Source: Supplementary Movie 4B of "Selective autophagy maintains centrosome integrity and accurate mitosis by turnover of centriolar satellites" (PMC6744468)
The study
The authors use siRNA to deplete autophagy factors such as ULK1 or ATG7 in cultured human U2OS osteosarcoma cells, and compare mitosis, mitotic exit and later cell fate with cells given a control siRNA.

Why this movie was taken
It belongs to the longer live recordings that follow cells through mitosis and afterwards. The label siCTRL marks this as the control siRNA condition. The cells stably express histone H2B-GFP (green, marks DNA/chromatin) and mRFP-α-tubulin, but only GFP and transmitted light (DIC, grey) were recorded here, to limit phototoxicity. Single panel, both channels overlaid. The printed clock gives minutes relative to nuclear envelope breakdown (0 min), from -10 to 235 min over 50 frames, which works out at about 5 min per frame. Scale bar 10 µm. Which cell differs from the one in Movie 4A, if any, is not stated in the text available.

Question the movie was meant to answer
In a control cell, how does the chromatin behave during and after mitosis, and what happens to the cell and any progeny over the following hours?

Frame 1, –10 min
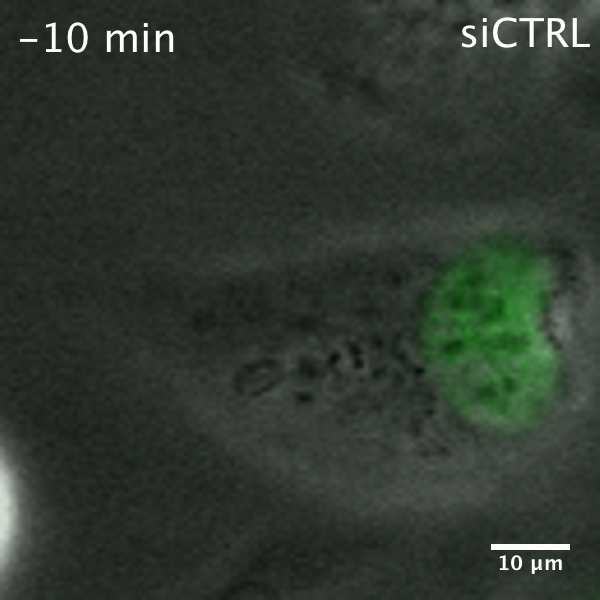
This U2OS osteosarcoma cell is about ten minutes from nuclear envelope breakdown by the clock, yet its chromatin still fills an intact-looking interphase-type nucleus. H2B-GFP, built into nucleosomes, spans a smooth-edged nucleus about 24 µm long with only fine grain and no distinct condensed threads, so the cell is probably in late G2 or earliest prophase. The darker pockets over the nucleus belong to the transmitted-light image, with no matching H2B-GFP gaps; they are probably nucleoli, which are optically dense, or organelles lying above it. The nucleus is indented on the side nearest the cell edge; a centrosome or dense organelles may lie there, but tubulin was not recorded. The cell body is still flat and spread, and vesicles and granules, which transmitted light cannot identify further, crowd the cytoplasm beside the nucleus, so mitotic rounding has not begun.

In a normal division, CDK1–cyclin B drives condensation and envelope breakdown, the spindle aligns the chromosomes, and the checkpoint delays anaphase until kinetochores attach. APC/C then triggers sister separation, and cytokinesis and envelope reassembly should yield two daughters, each with one nucleus.

Autophagy delivers cytoplasmic material to lysosomes, and the study asks whether losing ULK1 or ATG7 disturbs division or its aftermath. This control siRNA cell provides the baseline: does chromatin segregate cleanly, and do the progeny stay intact and mononucleate?

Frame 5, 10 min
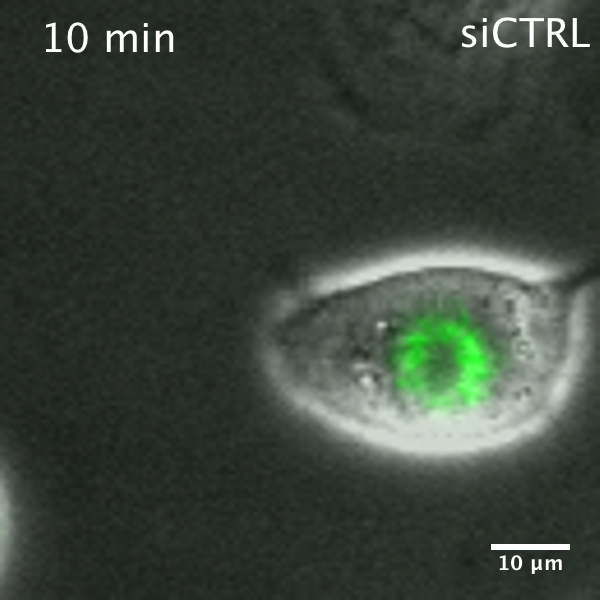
The cell has gone from prophase into prometaphase, and its chromosomes now form a ring, probably around the young spindle. H2B-GFP grain sharpens at –5 min and resolves into coarse condensed threads at 0 min, which supports the late G2/early prophase reading. At 0 min the nucleus is also deeply indented on the side facing the cell's tapered end, opposite its earlier notch. In other human cells, centrosomes and their microtubules push such invaginations into the envelope just before it opens (PMC10791920), so the young spindle probably lies there, though a focus change could alter the outline.

By 5 min the smooth outline is gone and the chromosomes make a C open toward that same side, with small chromatin pieces outside it. By 10 min they close into a ring about 12–13 µm across, with no separate pieces visible, so these have either been gathered in or left focus. In other human cells, dynein moves laterally attached kinetochores into such a rosette, an intermediate on the way to bipolar attachment (PMC5832872). The clear centre probably holds spindle microtubules, though tubulin was not recorded. H2B-GFP brightens as chromatin packs more densely.

The cell meanwhile retracts its margins and thickens, as its brightening edge shows, probably through adhesion loss and cortical tension; it remains lemon-shaped, so rounding is incomplete.

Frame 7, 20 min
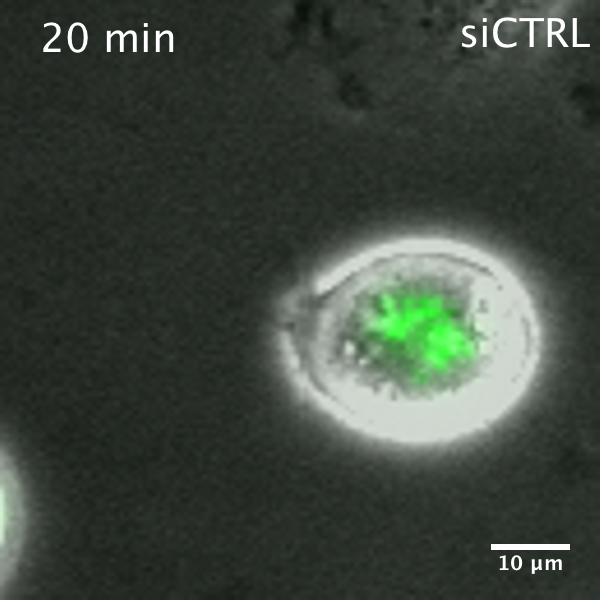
The chromosomes have left the ring and are being drawn toward the spindle's middle, so the cell is still in prometaphase, congressing but not aligned. By 15 min H2B-GFP marks a ragged oblique band across the formerly clear centre, with condensed threads projecting to one side. By 20 min it has drawn into brighter, thicker clumps, still lobed and too broad for a metaphase plate, and one small H2B-GFP piece sits apart, about 6 µm from the middle of the mass. This is probably one or a few chromosomes that have not congressed. In other human cells, sister kinetochores capturing microtubules from opposite poles, helped by CENP-E and chromokinesins, produce this shift. The spindle tilting, so the ring is seen from the side, could contribute; without tubulin these can't be separated. Unattached kinetochores, perhaps including those of the outlying piece, are probably keeping the checkpoint active.

Rounding is now nearly complete: the cell shortened from about 41 to 34 µm as it pulled in the tapered end, leaving a small attached remnant there. Cortical tension and osmotic pressure probably drive this, giving the spindle room. The thicker cell may blur the chromosomes.

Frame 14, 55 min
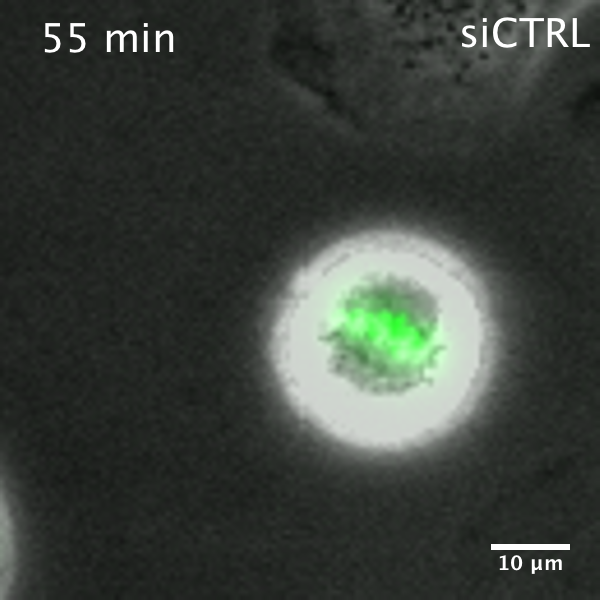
The cell has slowly gathered its chromosomes into a recognisable metaphase plate, so congression seems nearly complete about 50 minutes after envelope breakdown. Between 20 and 45 min H2B-GFP stays in broad, shifting clumps. The outlying chromatin piece remains apart, about 6–7 µm from the centre of the mass, through 30 min, draws close at 35 min and is no longer separate at 40 min, so it has probably congressed last. By 50 min the chromatin is an oblique band across the cell, and by 55 min the band is narrower, roughly 14 by 6 µm, with no stray chromosomes visible. In other human cells, bioriented sister kinetochores are held there by opposing microtubule pulls and polar ejection forces. The zones free of chromatin on either side probably contain the half-spindles, but tubulin was not recorded.

The chromatin has not split, so anaphase has not begun. Kinetochores of the late piece, or others lacking proper attachment, may have kept the checkpoint active, explaining the slow alignment; spindle tilt could also have hidden an earlier plate.

The cell has absorbed its remaining attached tip and is now nearly circular, about 28–30 µm across, so rounding, still incomplete at 20 min, is finished.

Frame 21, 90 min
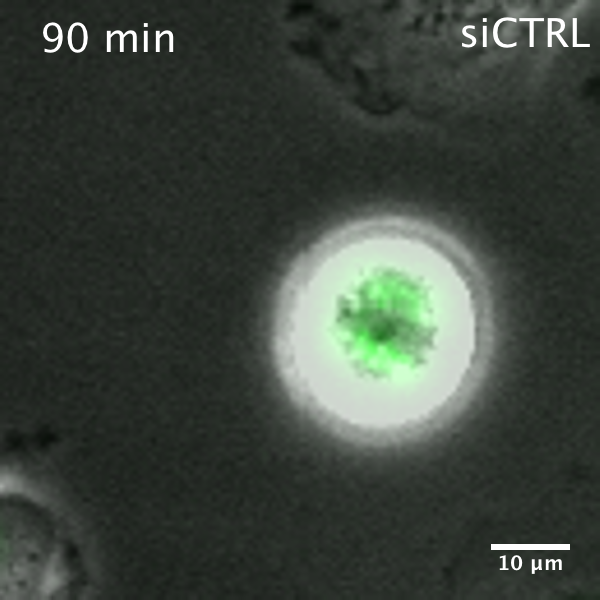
The cell has entered anaphase: its sister chromatids separated between 85 and 90 min, after the plate had held for at least half an hour. From 55 to 85 min H2B-GFP stays in one oblique band that tightens slightly, from about 5.3 to 4.6 µm at half height; the wider and narrower appearance in alternate frames follows the imaging, not the spindle. By 90 min it forms two masses about 7–8 µm apart, flanking a darker zone where the plate was, so separation is fast compared with the wait.

In other human cells, this switch comes when the last kinetochores satisfy the checkpoint: APC/C–Cdc20 destroys securin and cyclin B, and separase cuts cohesin. Kinetochore microtubules then shorten and the spindle elongates. Another control cell in this study (Movie 1A) had a plate by 15 min and separated sisters by 50 min, so this cell is slow. The long wait probably reflects late attachments or slow APC/C activation; imaging stress is possible.

The masses are still close and their H2B-GFP blurs together, so lagging chromatin or fine bridges cannot be excluded at this moment. The cell remains round without a furrow, so cytokinesis has not visibly started.

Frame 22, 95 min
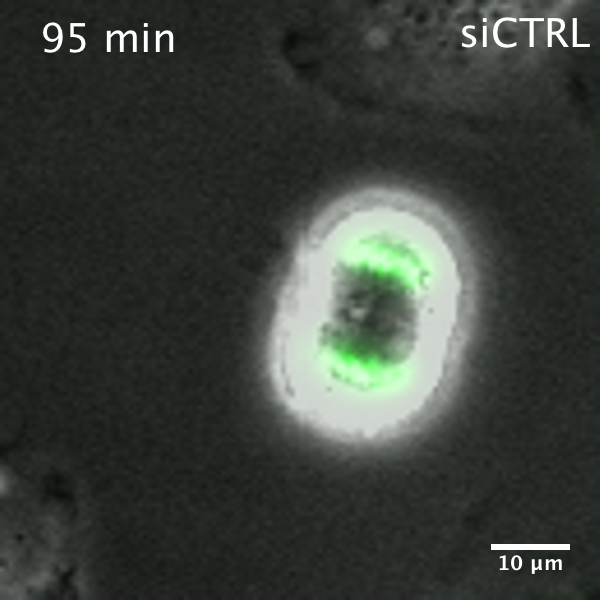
The cell is carrying anaphase through: its two chromatid sets move further apart, and the cell body lengthens along the same axis. H2B-GFP now marks two compact, roughly parallel bars about 14 µm apart, up from about 7–8 µm, an average of about 1.3 µm per minute. In other human cells, antiparallel microtubules sliding in the central spindle, with dynein pulling at the cortex, drive such late separation (anaphase B); without tubulin, its share versus kinetochore-fibre shortening can't be measured.

H2B-GFP between the bars falls to a few percent of their brightness, with no bridge or lagging chromosome visible, so segregation looks clean, though very thin threads could escape detection. The small bright spot there lacks clear GFP, so it is probably a vesicle.

The cell has stretched to about 32–34 µm and narrowed to about 25 µm, flattening its sides. Central-spindle signals are probably starting to activate RhoA and actomyosin at the equator while the poles relax, but no deep furrow has formed.

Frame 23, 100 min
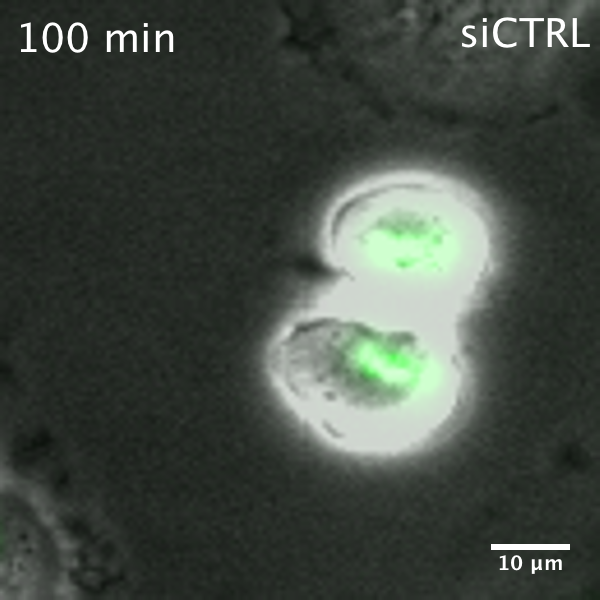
The cell has begun cytokinesis: within five minutes its flattened sides have pinched into a furrow between the two chromatid sets, giving a figure-eight. The bright rim leaves a neck of at most about 17 µm; the halo fills that zone, so the furrow may already be deeper, and the lower daughter's curved margin facing its sister suggests it is. In other human cells, centralspindlin and Ect2 at the central spindle activate RhoA, which drives formin-built actin and myosin II to constrict an equatorial ring. The furrow's position here, between the chromatin masses, fits that signalling. Neither abscission nor a thin midbody can be seen.

The cell lengthens by about 5 µm, while its H2B-GFP masses move only from about 14 to 15 µm apart. Chromosome separation has therefore slowed sharply, and the extra length probably comes from cytoplasm squeezed by the ring into the relaxed poles. Each future daughter holds one compact chromatin mass, probably in late anaphase or early telophase; envelope reassembly cannot be seen. H2B-GFP falls almost to background between the masses, so only a very thin bridge could be missed.

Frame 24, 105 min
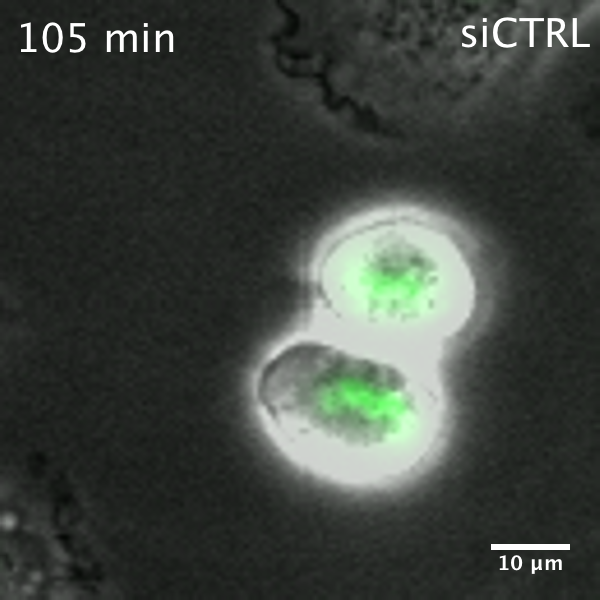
The dividing cell remains in cytokinesis, and its furrow holds its position with no sign of regression. The outer figure-eight has barely changed, but its width at the waist is set by bright halo, so it cannot show how far the ring has closed. The lower daughter's rounded margin can be traced along most of the side facing its sister, so the furrow is probably already deep; in another control cell of this study (Movie 1A), the central spindle was squeezed to a narrow bundle within about five minutes of clear anaphase.

The two chromatid sets remain about 15 µm apart, so spindle-driven separation is essentially over. H2B-GFP now covers more area and is dimmer in both daughters, and the lower bar begins to bend into a shallow arc while the upper keeps a straight core inside a haze. This could be the start of telophase, when in other human cells CDK1 substrates are dephosphorylated, envelopes reassemble and chromatin loosens. A tilt or focus change could also contribute, because a neighbour's edge sharpens in the same interval. Each daughter still holds one mass, with no H2B-GFP bridge visible between them.

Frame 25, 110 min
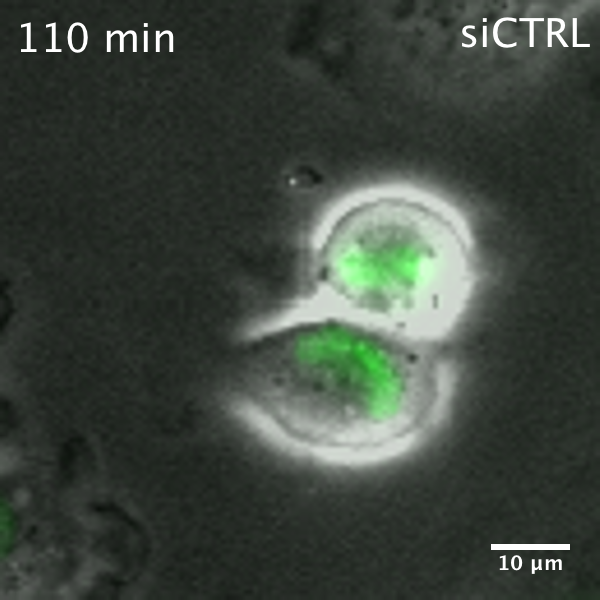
The cell has moved on through cytokinesis, and the daughters are starting to behave as separate cells. A sharp boundary now runs between them, so the furrow has ingressed deeply. A narrow link could remain, as neither a midbody nor abscission can be identified.

The lower daughter is beginning to flatten: it widens from about 24 to 28 µm, loses its bright rim on one side and extends a tapered margin there. Integrin adhesions and actin protrusion probably drive this as CDK1 activity falls. Its sister stays round, so respreading is asynchronous.

The chromatin masses come back toward each other, from about 15 to 13 µm, so the forces that held them apart have probably eased as the anaphase spindle disassembles and the cells settle side by side. H2B-GFP in the lower daughter forms a smooth crescent about 16 µm across, its hollow facing away from the division plane. This supports telophase: the reforming nucleus may be curving around the centrosome, which lies on that side after anaphase. The upper daughter's chromatin remains a broad bar, and no bridge is visible.

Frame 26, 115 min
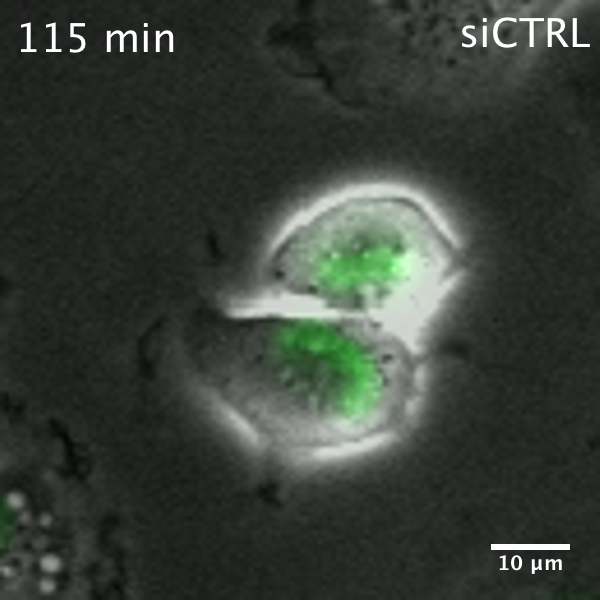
Both daughters are now respreading as they leave mitosis, the upper one roughly five minutes behind its sister. The upper cell loses its circular outline, becoming a low dome with angular corners as it widens from about 20 to 25 µm. The lower cell's bright rim breaks up further, and a thin margin reaches outward on the side where it first flattened, taking it to roughly 33 µm. Falling CDK1 activity probably lets integrin adhesions regrow and Rac/Arp2/3-driven actin push the edges out while cortical tension relaxes. The short lag suggests that local adhesion, rather than a different cell-cycle state, sets the order.

A sharp boundary persists between the daughters, so the furrow shows no sign of regressing, though glare still hides any midbody and abscission cannot be judged.

H2B-GFP remains a single mass per daughter, a bar above and a crescent below about 15 µm across, its edges slightly softer. This may be early decondensation, but thinning of the cells or a focus change could also soften them.

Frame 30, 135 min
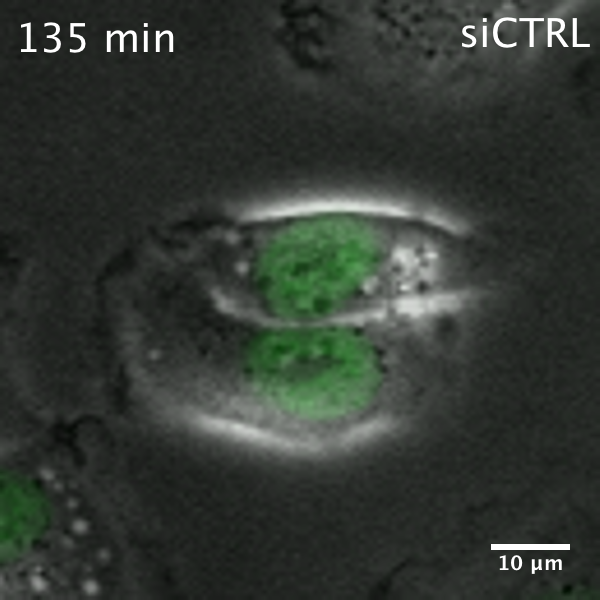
Both daughters have rebuilt interphase-like nuclei within about 45 minutes of anaphase onset, which makes real decondensation the better reading of the softened chromatin at 115 min. In the lower daughter, the H2B-GFP crescent fills in and closes into an oval by 125 min, keeping a central slit without chromatin; the upper bar broadens into a smooth oval by 130 min and shows a fainter slit by 135 min. Each nucleus is then about 16–17 µm long. From 120 to 135 min their areas grow by roughly 20–35% and they dim, while total H2B-GFP stays nearly constant and almost equal in the two, so the same histone pool is spreading. In other human cells, this swelling follows CDK1 substrate dephosphorylation, envelope sealing and import through new pores. The slit in the lower nucleus is probably the remnant of the crescent's hollow. The small dark pockets in transmitted light are more likely reforming nucleoli.

The daughters respread mainly along their shared border, the upper reaching about 34 µm, and the lower adding a broad, thin lamella. Thinning exposes a cluster of granules in the upper cell, whose identity is unknown. Each cell has one nucleus with no visible micronucleus or chromatin bridge; abscission remains unresolved.

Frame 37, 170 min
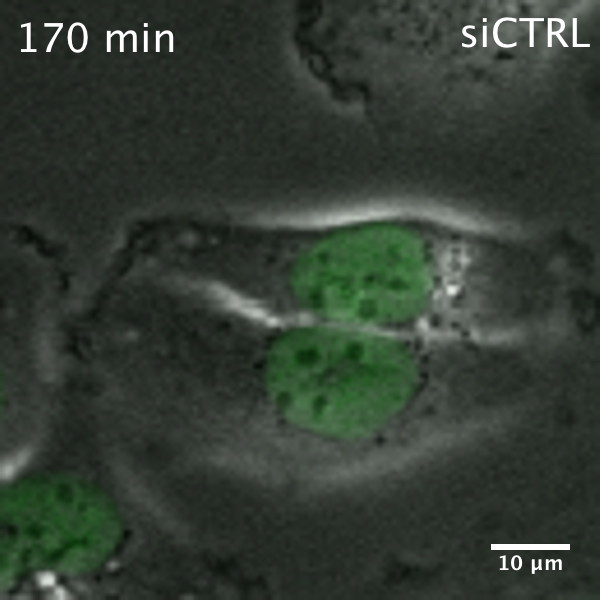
Both daughters are consolidating a flat, interphase-like state, probably early G1. The lower nucleus grows from about 17 by 12 to 19 by 14 µm and the upper from about 16.5 by 12 to 18 by 13 µm, while total H2B-GFP in each stays nearly constant. Import through new pores probably drives this, although flattening of the cells would also widen the nuclei without adding volume.

In the lower nucleus, about four rounded dark pockets, each about 2 µm wide, hold their places from 145 min in transmitted light. H2B-GFP shows no measurable loss at them, so they are known by their optical density, which supports nucleoli but does not prove it; chromatin above and below could mask exclusion. In other human cells nucleoli re-form as RNA polymerase I resumes and prenucleolar material gathers at rDNA. The irregular central gap is different: H2B-GFP is about a quarter dimmer there, and it narrows, so it is more likely the closing remnant of the crescent's hollow.

The nuclei, side by side until about 160 min, begin to slide along the shared border and are offset by about 3 µm at 170 min. Both cells spread further, and the lower cell's bright rim fades as it thins. The boundary persists, so cytokinesis has not regressed, but abscission is still unproven. Each daughter keeps one nucleus with no visible micronucleus or H2B-GFP bridge.

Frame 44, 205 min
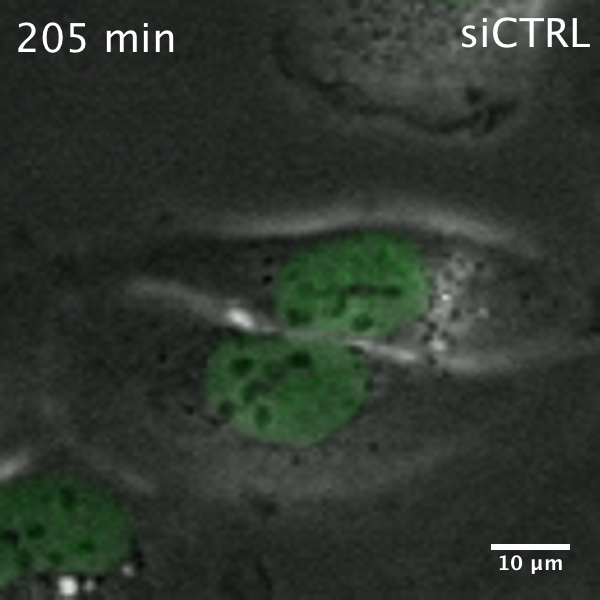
The daughters remain paired in what is probably early G1, and their nuclei continue to slide past one another. The lower nucleus shifts a further 5 µm or so along the shared border relative to its sister, mostly between 185 and 205 min, bringing the offset to 8–9 µm; it keeps its pattern of rounded pockets without obvious rotation. Cytoskeletal pulling through LINC complexes, or early polarisation of the daughters, could drive this. Both nuclei lengthen slightly, to about 21 µm, probably through continued import and flattening, since the bright cell rims also soften.

The upper nucleus shows a narrow dark line in transmitted light, clearest from 190 min. H2B-GFP is strongly reduced only in a short gap, about 2–3 µm across, near its middle, which deepens over this interval. An envelope fold could explain both, though an elongated nucleolus is possible. The lower nucleus's central gap persists at a similar depth, about a quarter below its surroundings, so a lasting fold or cleft left from nuclear reassembly fits as well as a closing hollow.

The border between them holds, and each cell keeps one nucleus without a visible micronucleus or H2B-GFP bridge. A compact bright spot on that border could be a midbody remnant or a thickened edge, so abscission stays unproven.

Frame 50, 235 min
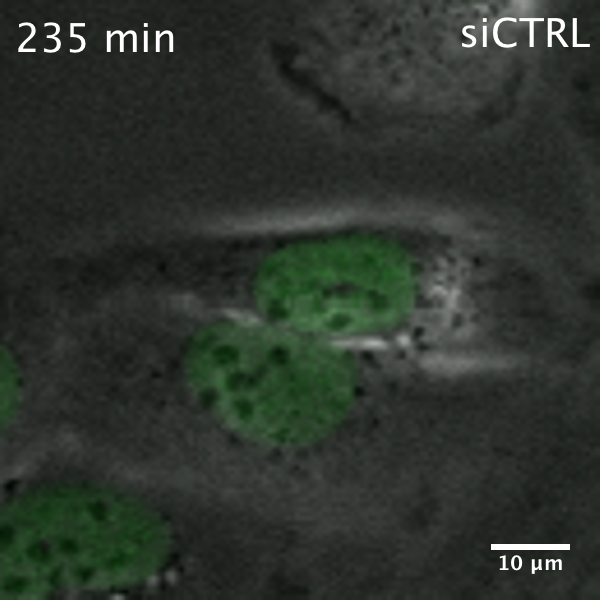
The daughters end the recording as two flat, living, mononucleate cells, probably still in early G1 about 145 min after anaphase onset. Their nuclei no longer slide past each other: both shift about 2 µm the same way along the shared border, so the earlier offset of about 8 µm holds. Each enlarges slightly, to about 21–22 µm long, the lower more than the upper, probably by continued import and flattening, as the lower cell's rim has almost disappeared.

The upper nucleus's dark line in transmitted light shortens into a small arc, with a separate pocket beside it from 225 min, while the H2B-GFP gap at its middle becomes deeper. A fold that is contracting to a local cleft could do this. The lower nucleus's rounded pockets, probably nucleoli, persist in transmitted light.

The bright border spot flares at 210 min and disperses by 215 min, favouring a transient ruffle over a stable midbody remnant. The border is hard to trace where the nuclei nearly overlap, and abscission stays unproven. With no visible micronucleus or bridge and nearly equal H2B-GFP totals in the two nuclei, this control cell shows apparently clean segregation despite its slow alignment and late anaphase.

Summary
This control U2OS cell converted one nucleus into two by condensing, aligning and separating its chromosomes, then dividing its cytoplasm. At –10 min H2B-GFP filled an interphase-like nucleus. Condensed threads appeared at 0 min, a prometaphase ring at 10 min, and a recognisable plate by 50–55 min, while the cell pulled in its tapered ends and became round. One small chromatin piece stayed apart from the mass from 20 to 35 min and joined it by 40 min. The plate held until 85 min. By 90 min sister chromatids had separated by 7–8 µm, reaching about 14 µm at 95 min and 15 µm at 100 min. In other human cells, checkpoint silencing and APC/C-driven cohesin cleavage trigger this switch. A furrow formed by 100 min, and a sharp boundary separated the daughters at 110 min, probably through actomyosin constriction. The daughters respread from 110 min, and by 135 min each had a smooth, dimmer, interphase-like nucleus. These nuclei enlarged through 235 min while their total H2B-GFP stayed nearly constant. Rounded pockets in transmitted light are probably nucleoli. The cells stayed flat and paired, probably in early G1.

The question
In this control cell, chromatin condenses, aligns slowly, separates into two compact sets and decondenses into one nucleus per daughter. Both daughters remain alive and mononucleate, with no visible micronucleus, bridge or furrow regression, and their total H2B-GFP differs by less than 10%. The alignment frames (20–85 min), anaphase and cytokinesis frames (90–110 min) and nuclear recovery frames (115–235 min) show this. The GFP-only Movie 4A shows this same cell and supports the chromatin readings.

The movie answers clearly for chromatin behaviour and short-term fate, but only partly for later fate. It stops about 145 min after anaphase, abscission is unproven, and very fine bridges or whole-chromosome errors could be missed. One cell cannot establish what is typical of controls or show an effect of autophagy loss, which requires comparison with many depleted cells.

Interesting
First, the cell aligned slowly and then held a plate for at least 30 min, entering anaphase at 85–90 min; the control cell in Movie 1A had a plate by 15 min and separated sisters by 50 min. The late chromatin piece suggests slow attachment contributed to alignment, but it had joined 45–50 min before anaphase, so other late attachments, slow APC/C activation or light stress may also matter. I am confident of the delay, not its cause. Imaging MAD1 or MAD2 at kinetochores, at several light doses, would separate these.

Second, the upper daughter keeps a granule cluster beside its nucleus from 135 to 235 min, with no comparable cluster visible in its sister. Lysosomes or other vesicles may be inherited unequally, though the upper cell's thickness may exaggerate the contrast. My confidence is low to moderate. LAMP1 and LC3 reporters followed through many divisions would test it.

Third, the daughter nuclei slid about 8 µm relative to each other between 160 and 205 min, in two steps (about 160–175 and 185–205 min), and the offset then held. Early polarisation or LINC-mediated pulling could cause this. The shift is clear, the mechanism a guess. Centrosome imaging and dominant-negative KASH would test it.

